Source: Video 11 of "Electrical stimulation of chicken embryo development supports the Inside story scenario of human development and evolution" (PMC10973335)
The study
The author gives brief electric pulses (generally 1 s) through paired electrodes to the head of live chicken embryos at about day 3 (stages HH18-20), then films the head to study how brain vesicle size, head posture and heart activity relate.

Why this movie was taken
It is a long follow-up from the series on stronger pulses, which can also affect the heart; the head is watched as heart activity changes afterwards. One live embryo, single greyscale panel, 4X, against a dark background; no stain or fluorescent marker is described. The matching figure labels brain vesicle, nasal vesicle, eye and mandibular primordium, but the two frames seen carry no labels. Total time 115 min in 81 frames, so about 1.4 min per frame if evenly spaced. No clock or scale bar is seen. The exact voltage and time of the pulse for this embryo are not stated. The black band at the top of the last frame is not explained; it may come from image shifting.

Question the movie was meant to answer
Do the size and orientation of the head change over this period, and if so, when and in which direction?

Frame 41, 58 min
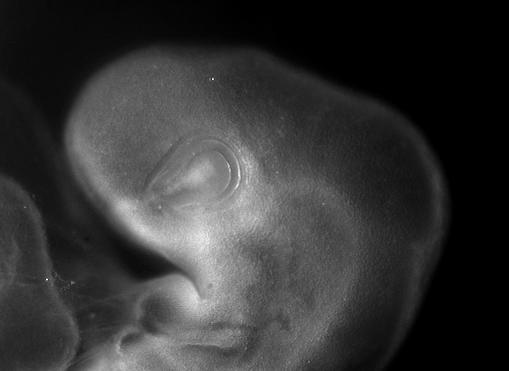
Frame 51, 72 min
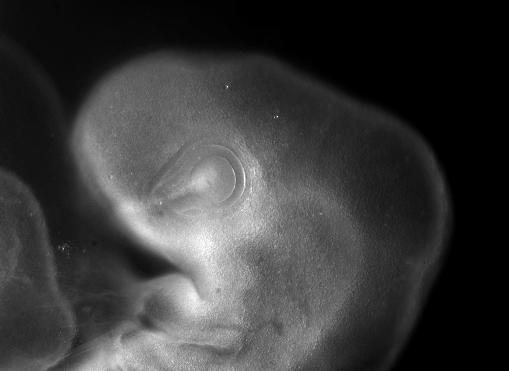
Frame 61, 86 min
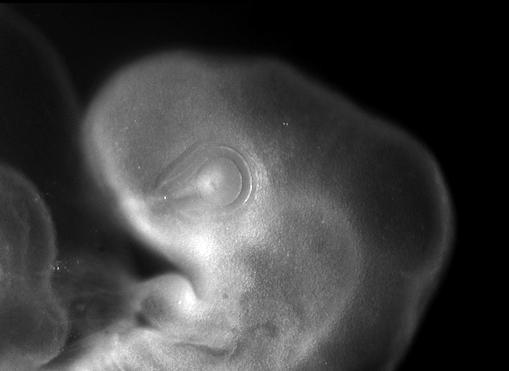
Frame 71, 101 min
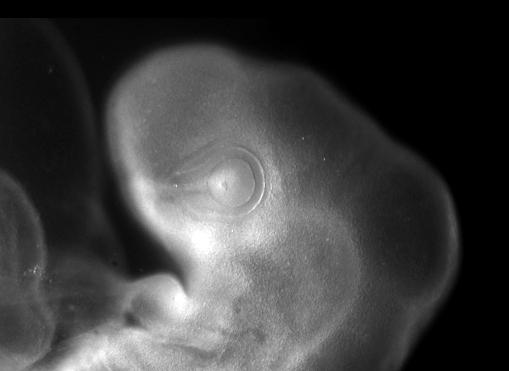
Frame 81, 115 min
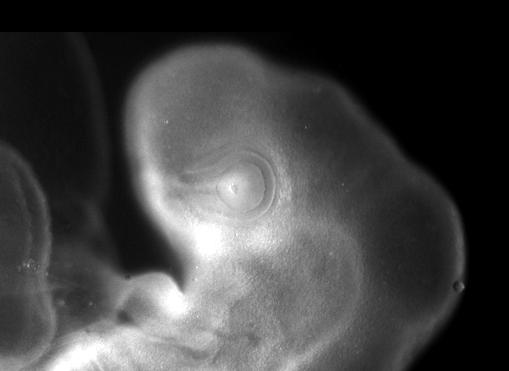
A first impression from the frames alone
The head unbends fastest as the heart falls still, but the unbending starts first. Seen: the cleft above the mandibular primordium opens and the eye turns away from the chest from about 82 min, fastest at about 89-95 min. The heart margin jumps between frames until about 90 min and is still by about 100 min. Known: beating fills the head vessels and vesicle pressure helps keep the brain distended. Inference: falling output may release a flexure that was held under load, but arrest cannot have started the turn. Gradual weakening before visible arrest, or general failure of the embryo, both remain possible. A reversal of head posture within half an hour is far faster than growth, so the day-3 bend may be partly a pressurised, reversible posture.

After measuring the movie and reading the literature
Chick embryo head unbends while heartbeat fades
In one day-3 chick embryo from an electric-pulse study, the bent head swings back by roughly 16 to 18 degrees in the last 35 minutes, starting while the heart wall still moves and continuing as that movement almost disappears for a time; the source paper already reports this turn and links it to a weakening heart.

First, what is missing: no heart output, pressure or beat rate was measured and no reversible arrest was done, so cause is untested. The time order rests on 1 of 1 movie.

The turn is real. The eye rotates retrogradely by about 4 degrees up to 80 min and 21.5 degrees by 115 min, fastest (0.7-0.8 degrees per minute) at 91-95 min. A synthetic 20-degree turn was recovered as 18.7, and a forehead-border fit gave 16 degrees over 80-115 min, though more step-like. The black band from frame 58 is an imposed vertical shift and cannot rotate the head.

The bulge facing the forebrain matches the heart in Supplementary Figure 7. Its margin jumps 6.1 px between frames early, 4.4 px at 81-91 min, 2.6 px at 91-101 min and about 0.7 px at 102-110 min. So the turn speeds up while the wall still moves, as the reader said. But the decline is gradual, and the stillness is not final: at frames 78-79 the margin shifts about 9 px while eye and jaw stay put. Frames 86 s apart cannot show true arrest.

The tracked midbrain grows by about 10% to 34 min and then shrinks; the forebrain measure does not fall during the fast turn. A slow turn may begin near 45 min, but two measures disagree.

Falling heart output unloading the head is the best explanation, by inference. Video 12, bleeding with no pulse, shows about 20 degrees of the same turn after a delay, and the author reports 5 of 5. Videos 8 and 9, labelled as raised heart tone, turn the opposite way. Against it: heart excursion barely changes as the turn accelerates, and Video 19 turns 6 degrees with neither pulse nor stated heart change, while Video 18 turns 12 degrees, mostly early. A retrograde turn is therefore not specific to a failing heart. General failure of the embryo is not excluded.

The paper already states the central point: the head constricts and flexes back as the heart calms or weakens, citing this movie. A heart-dependent, reversible bend is the author's idea. I did not find there the time order or the near-still window; the Figure 6C wording 'returns to normal' fits poorly with the movie. Searches found no other paper on heart output and head bend; the nearest outside paper opened concerns blood flow after arrest at day 3. Real, mostly reported, with a modest timing detail added.

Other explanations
1. General failure of the embryo, heart and head declining in parallel (about 20%). FOR: no recovery is filmed, near-still heart late. AGAINST: nothing here excludes it; bleeding also harms the embryo.
2. Active contraction of cell belts, from the pulse or handling, independent of the heart (about 15%). FOR: weak pulses give up to 30 deg; Videos 18 and 19 turn by 12 and 6 deg. AGAINST: those movies turn fastest early and slow down, whereas here the turn accelerates after about 80 min; pulse time here is unknown.
3. Passive slump or out-of-plane roll (about 8%). FOR: eye and chest change aspect and focus, neck region also turns. AGAINST: the cleft itself opens with the mandible nearly fixed in view.
4. Image-shift artefact (about 2%). The vertical shift cannot rotate the head or open the cleft.
Separate point: the quiet heart window may be undersampling of a slow beat instead of arrest. Not excluded.

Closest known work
Nearest: PMC10973335 (source, opened): same embryo, turn, size change, causal idea and bleeding control. Left as new: only the time order in 1 embryo and the late near-still window.
PMC10586597 (opened at passages): day-3 chick hearts stopped by KCl, blood keeps flowing slowly for about 50 min. Same: heart stopped at day 3. Differs: blood flow measured; search words flexure, posture and brain gave no match.
PMC7618324 (abstract; opened for search words, no match for heart, blood or flexure): lumen pressure shapes the early chick brain. Differs: lumen and not vascular pressure, and the abstract gives no head posture.
PMC7618325 (abstract only): a method to change lumen pressure.

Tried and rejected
Rigid template registration was rejected: it gave 4.6 deg for a true 6 deg and drifted to impossible values. Lower-neck tracking was not used as a body reference: it nears the frame edge and its scale drifts to 1.2. Forehead edge before about 75 min was not trusted. The first Video 12 and 19 tracking, with accumulated points, broke at jumps in framing or brightness and was replaced by re-seeded tracking that skips them. After frame 26 of Video 12 the patch shrinks to 0.81, so its later 10-14 deg is not relied on. A last check of the frame 78-79 shift by phase correlation failed on a software error, so that shift rests on optical flow and the difference image only. Heart-region brightness is noisy.

